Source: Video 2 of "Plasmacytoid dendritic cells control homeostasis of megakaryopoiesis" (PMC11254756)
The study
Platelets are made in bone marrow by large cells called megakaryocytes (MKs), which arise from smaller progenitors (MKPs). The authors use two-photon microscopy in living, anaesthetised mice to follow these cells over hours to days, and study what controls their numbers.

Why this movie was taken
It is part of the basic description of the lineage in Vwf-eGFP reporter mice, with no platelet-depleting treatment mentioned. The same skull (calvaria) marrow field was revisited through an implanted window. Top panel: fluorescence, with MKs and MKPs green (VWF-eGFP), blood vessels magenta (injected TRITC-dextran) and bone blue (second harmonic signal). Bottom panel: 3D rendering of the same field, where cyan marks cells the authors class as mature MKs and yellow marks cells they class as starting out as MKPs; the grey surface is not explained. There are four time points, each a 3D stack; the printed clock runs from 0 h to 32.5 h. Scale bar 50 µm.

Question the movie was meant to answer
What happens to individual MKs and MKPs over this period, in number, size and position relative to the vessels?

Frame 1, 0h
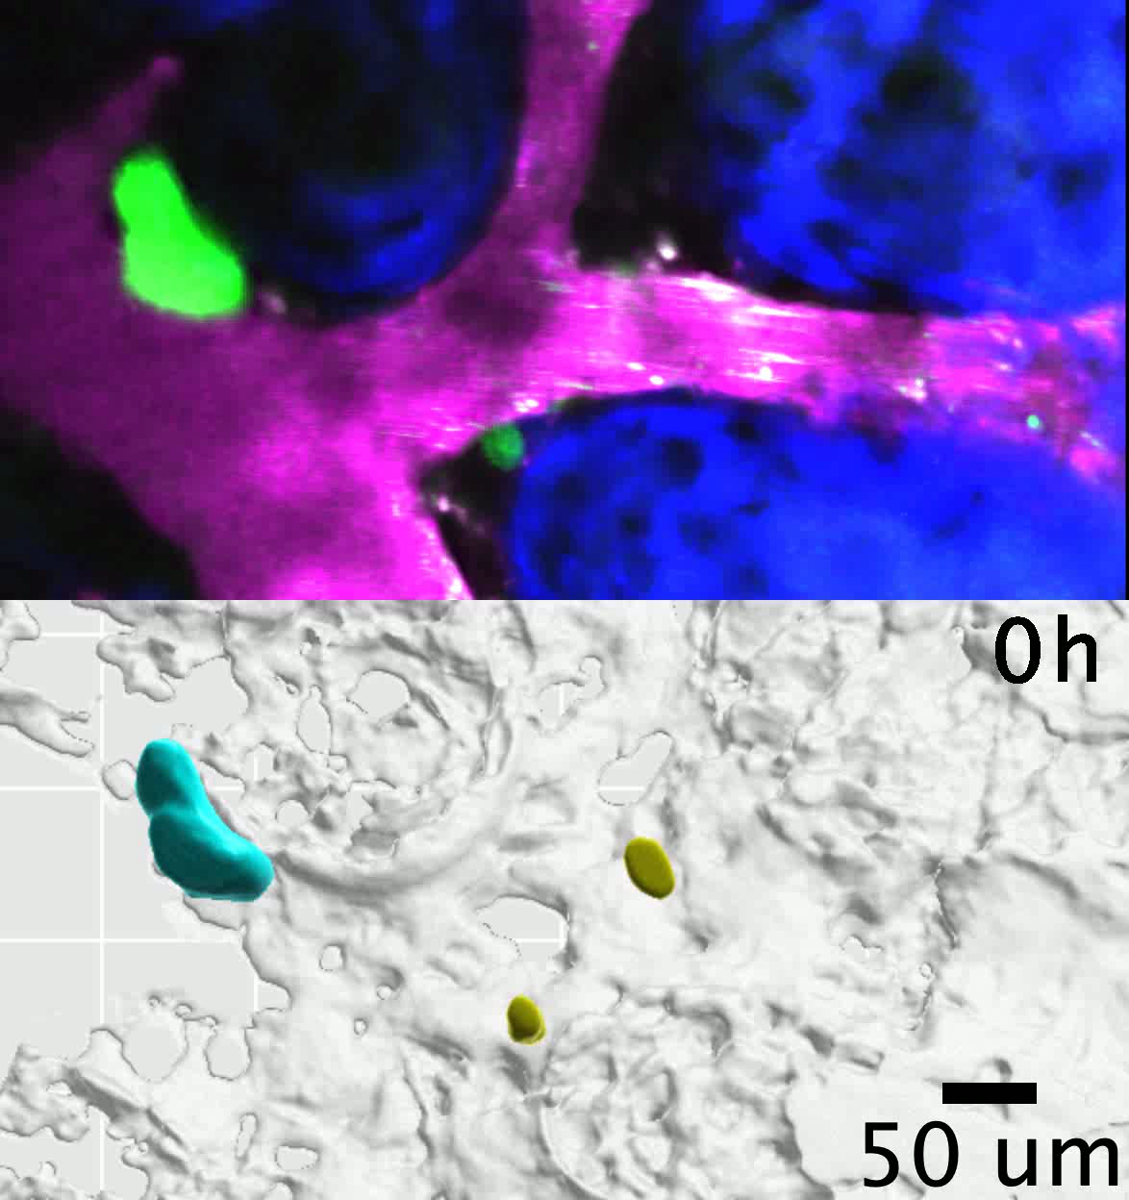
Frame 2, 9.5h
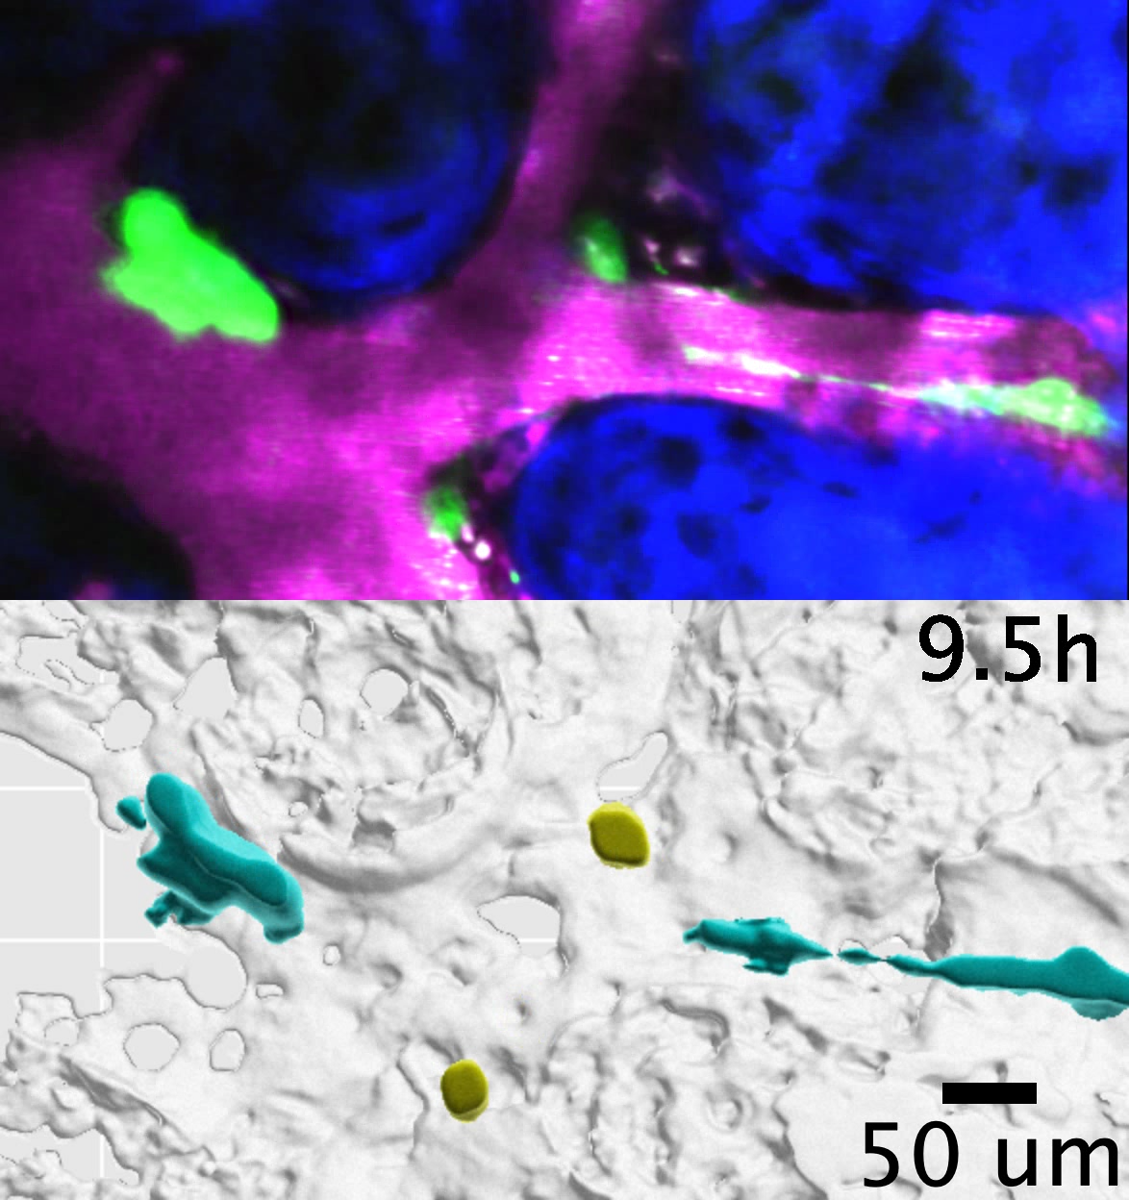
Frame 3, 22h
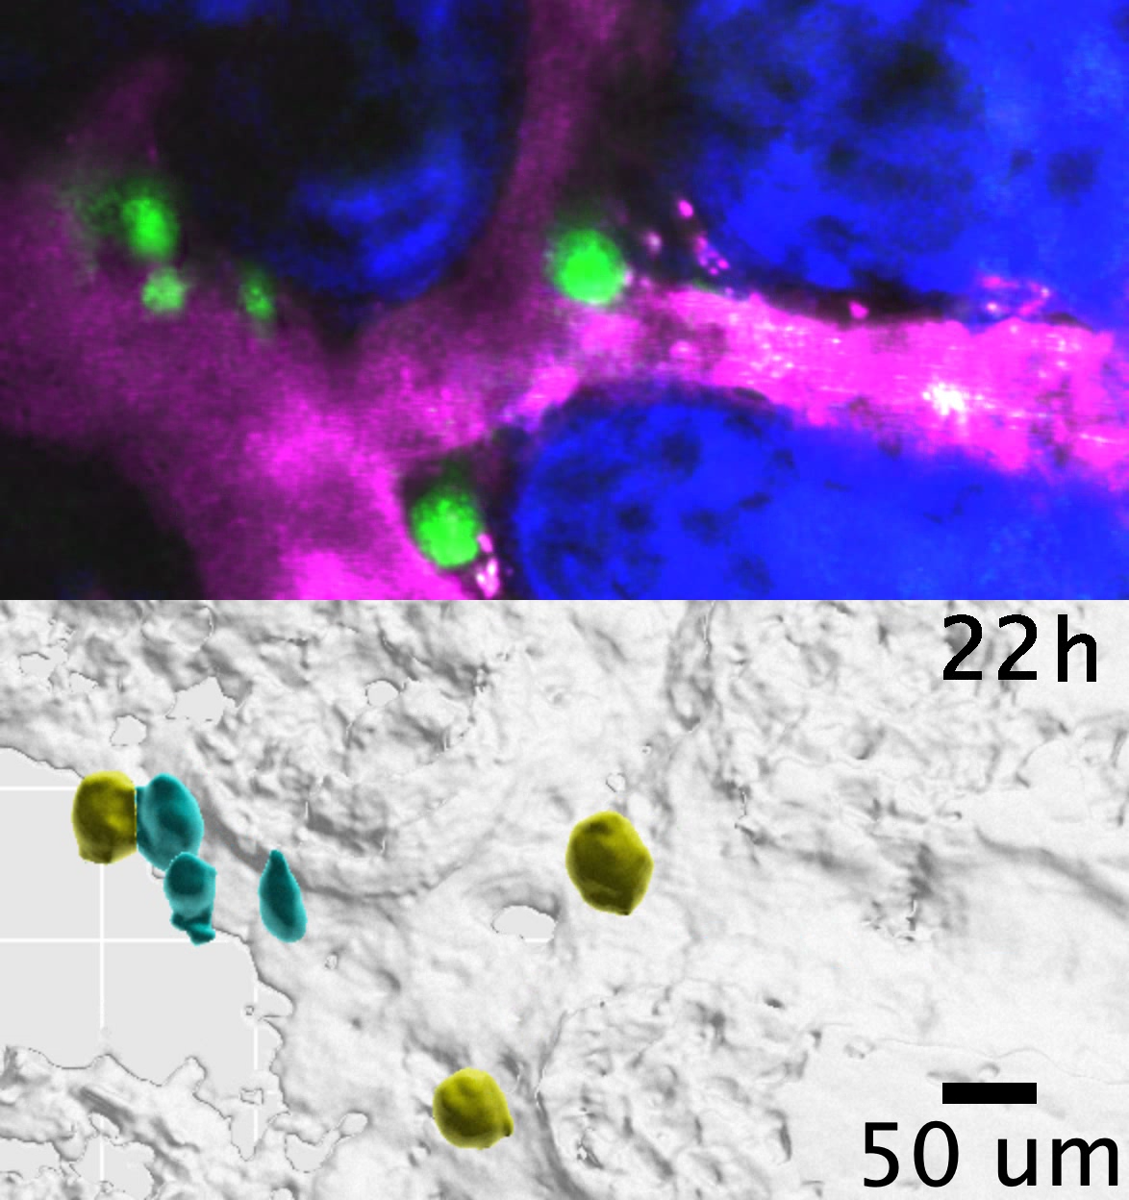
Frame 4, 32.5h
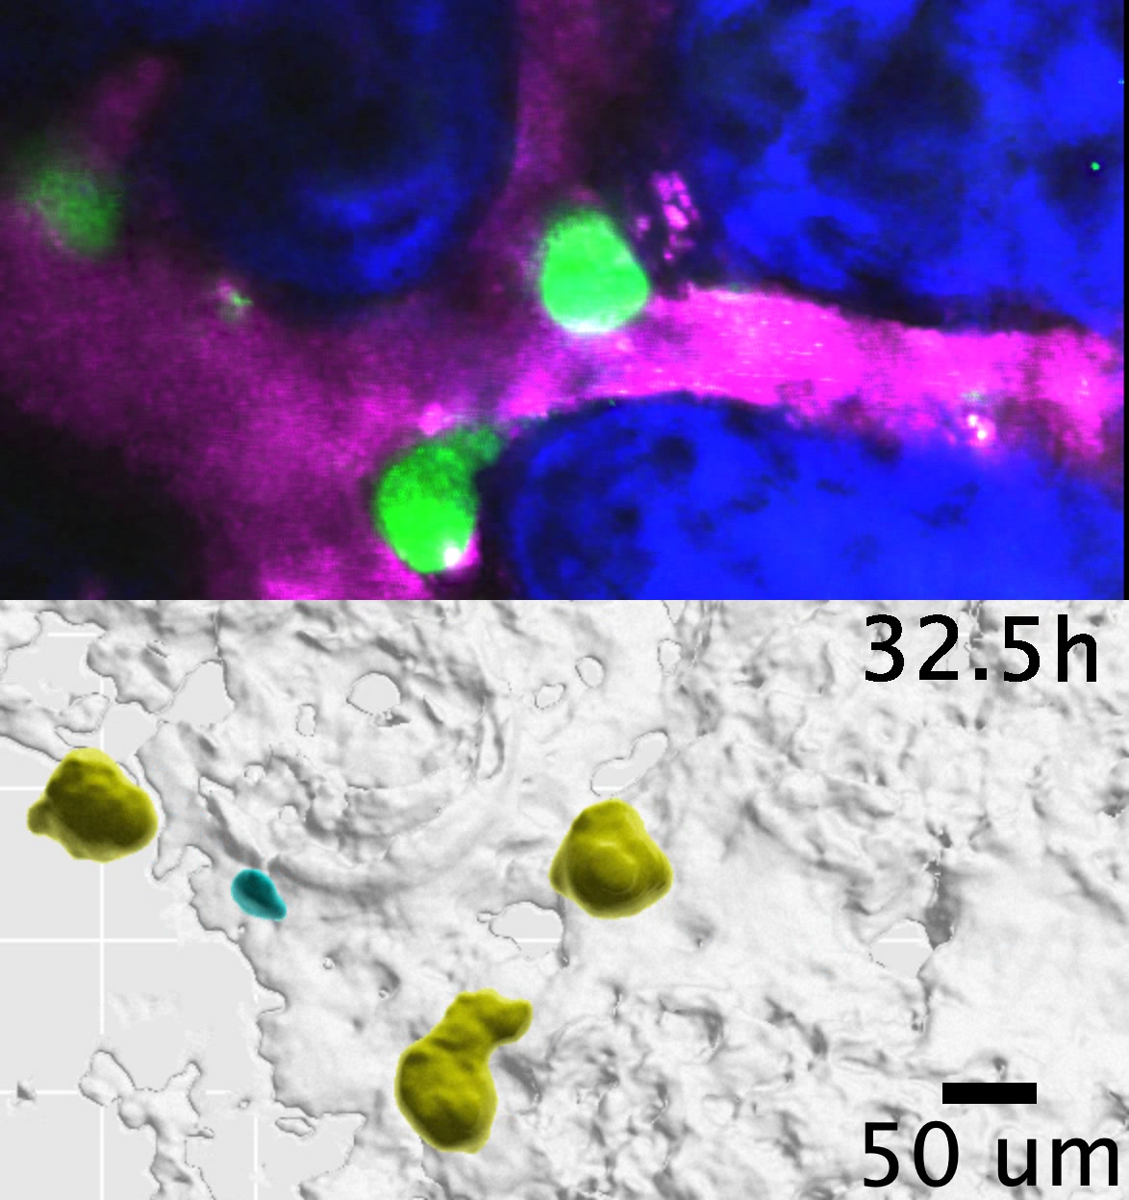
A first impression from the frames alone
MKPs enlarge faster than one-doubling-per-cycle endomitosis would easily explain. In the fluorescence view the lower MKP goes from about 19 µm across at 9.5 h to roughly 55 µm at 32.5 h. If it is roughly spherical, that is about 20-fold in volume, or more than four doublings in 23 h (about 5 h each). The rendering of the branch-corner MKP (about 30 to 60 µm) is more conservative: three doublings, about 8 h each. Neither cell visibly divided. Endomitosis is known to double DNA once per cycle. If cycles last many hours, cytoplasm and membrane must expand partly independently of DNA replication, or a late, fast growth phase exists. Inference: these cells may have been caught switching from slow progenitor growth to rapid cytoplasmic maturation. Single-slice widths and saturated GFP could exaggerate the rate.

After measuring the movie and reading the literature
Platelet-precursor cells swell about tenfold in a day
Two of two small platelet-precursor cells followed in living mouse marrow grew roughly 10- to 30-fold in estimated volume over 32.5 hours, in line with the growth of about tenfold that the paper already reports; the movie has no DNA signal, so it cannot show whether this outpaces DNA copying, and its scale bar probably makes the cells look about 1.6 times too wide.

The test that the claim needs, DNA content or S phase in the same cells, cannot be run: the movie has no nuclear signal. What can be tested is how fast the cells grow.

Platelet-forming megakaryocytes grow out of small progenitors. The first reader saw two progenitors enlarge, up to 20-fold within 23 h, and asked whether that is too fast for one DNA doubling per endomitotic cycle.

Growth is real in 2 of 2 cells. In the renderings the corner cell's diameter rises from 53 to 113 px in 32.5 h and the lower cell's body from 35 to 96 px. As volume that is 9-13-fold, and 19-21-fold for the lower body or 27-30-fold with its late tail (37-fold by mean axis). Doubling takes about 9-10 h and 7 h. A third cell, seen twice, doubles in 7 h. Magnification does not change.

The 20-fold in 23 h is probably inflated. The fluorescence panel does give 24- and 29-fold, but it undersizes both cells most at 9.5 h, and misses the corner cell at 0 h. The renderings give about 6-fold for the corner cell and 9-15-fold for the lower one, 19-fold by one method.

A late burst is seen in 1 of 2 cells and only with the tail included. The corner cell slows at the end, and the lower body does not speed up. Against a simple steady picture, the lower cell fits exponential growth better than a straight line, and the corner cell is slow before 9.5 h by one of two measures.

Absolute sizes mislead. The movie's bar makes the panel 600 um wide; Fig. 1c and Extended Data Fig. 2c give about 395 and 354 um, and the rendering grid agrees with the figures. At that scale the corner cell reaches 35-40 um, as in Fig. 1e; at the movie's scale, 60 um, larger than any of 68 fixed MKs. The lower cell's whole outline remains at or above the plotted maximum rate at either scale; only its body fits inside. Which bar is wrong is inferred; fold changes do not depend on it.

The paper already reports about tenfold growth, citing this video, and plots diameters and rates. The nearest outside paper, PMC10102126, shows that cytoplasm and ploidy can separate; nothing in this movie adds to that.

So the link to endomitosis is unsupported rather than disproved: 3-5 volume doublings in 32.5 h are similar in number to known endomitotic rounds. In these two cells I see ordinary maturation, already reported, at a rate that was overestimated.

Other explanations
1. Late fast phase or switch (first reader). For: the lower cell's whole outline speeds up at the end (9.3, 7.7, 4.7 h); the corner cell is slower before 9.5 h than just after by equivalent diameter (13.7 then 7.5 h). Against: the corner cell slows at the end (11.4 h); the lower body does not speed up (8.0, 6.6, 8.1 h); by inscribed circle the corner's early rate is 8.6 h. So 1 of 2 cells, by one of two outlines. About 12%.

2. Volume growth outruns DNA replication. For: cytoplasm and ploidy can separate (PMC10102126). Against: nothing here measures DNA, and the rates do not require it. Untestable here; possible in general, about 35%.

3. Mostly optical or threshold effect. For: saturation, brightening GFP, denoising (Methods). Against: diameter more than doubles in 2 of 2 cells at both colour thresholds and at every fluorescence threshold, with bone magnification constant to 2%. About 3% as the whole cause; almost certain as part of the 20-fold figure.

4. The lower cell's tail at 32.5 h is a second cell or fragment. For: new lobed extension. Against: continuous in both panels. About 15%; changes only the lower cell's upper estimate.

5. Different cells at different visits. For: gaps of 9.5-12.5 h; the lower cell moves between 0 and 9.5 h. Against: positions stable later; the authors show it as one MKP migrating before growth. About 7%.

6. The figures' bars, not the movie's, are wrong. For: I measured bars on reduced images, and the two figures differ from each other by about 10%. Against: both figures, the grid and ED Fig. 1c cell sizes agree against the movie. About 7%.

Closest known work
PMC11254756 (source, opened): the same cells and the same growth, with rates plotted. What is left: it does not set growth rate against endomitotic cycles, and neither can this movie.

PMC10102126 (opened, passages; nearest for the idea): mouse MKs of one ploidy split into large- and small-cytoplasm cells; losing the large class leaves ploidy unchanged, and ploidy maturation is said to precede cytoplasmic maturation. Same: cytoplasm separable from DNA. Differs: sorting and a knockout, no live growth.

PMC2935456 (opened, passages): mature MKs stop DNA replication but keep making protein; size rises during endomitosis. Same concept; mainly a cell line plus primary MKs.

PMC5527048 (opened, passages): mean MK diameters about 20-22 um, slow motility, DNA synthesis in MKs after platelet depletion. No long single-cell growth.

PMC11285727 (opened, passages): review, mostly three endomitoses to 16N, up to six to 128N; it also gives MK size up to 100 um, which means 60 um is not impossible in itself.

My searches found no in vivo measurement of volume doubling against S phases in one MK, but they cover open titles and abstracts only.

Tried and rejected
Taking fluorescence widths at face value: rejected, slice below rendering in 7 of 8 measurements (corner, lower and third cell). My earlier statement that slice and rendering agree for large cells was too strong: at 32.5 h the ratios are 1.01, 0.88 and 0.70. Treating the lower cell at 32.5 h as a sphere: replaced by body-only and whole-outline ranges. Morphological opening did not strip the tail well (125.8 px). Movie scale bar for absolute sizes: rejected after checks against two figures, the grid and fixed-cell sizes. Linear against exponential growth: four points per cell, no law claimed; exponential is slightly better for the corner cell (0.989 vs 0.981) and clearly better for the lower cell. Magnification drift: tested and excluded with a planted control. Repeats in Videos 1 and 3: impossible. A published mouse endomitosis cycle length was searched for and not found, so none is cited.

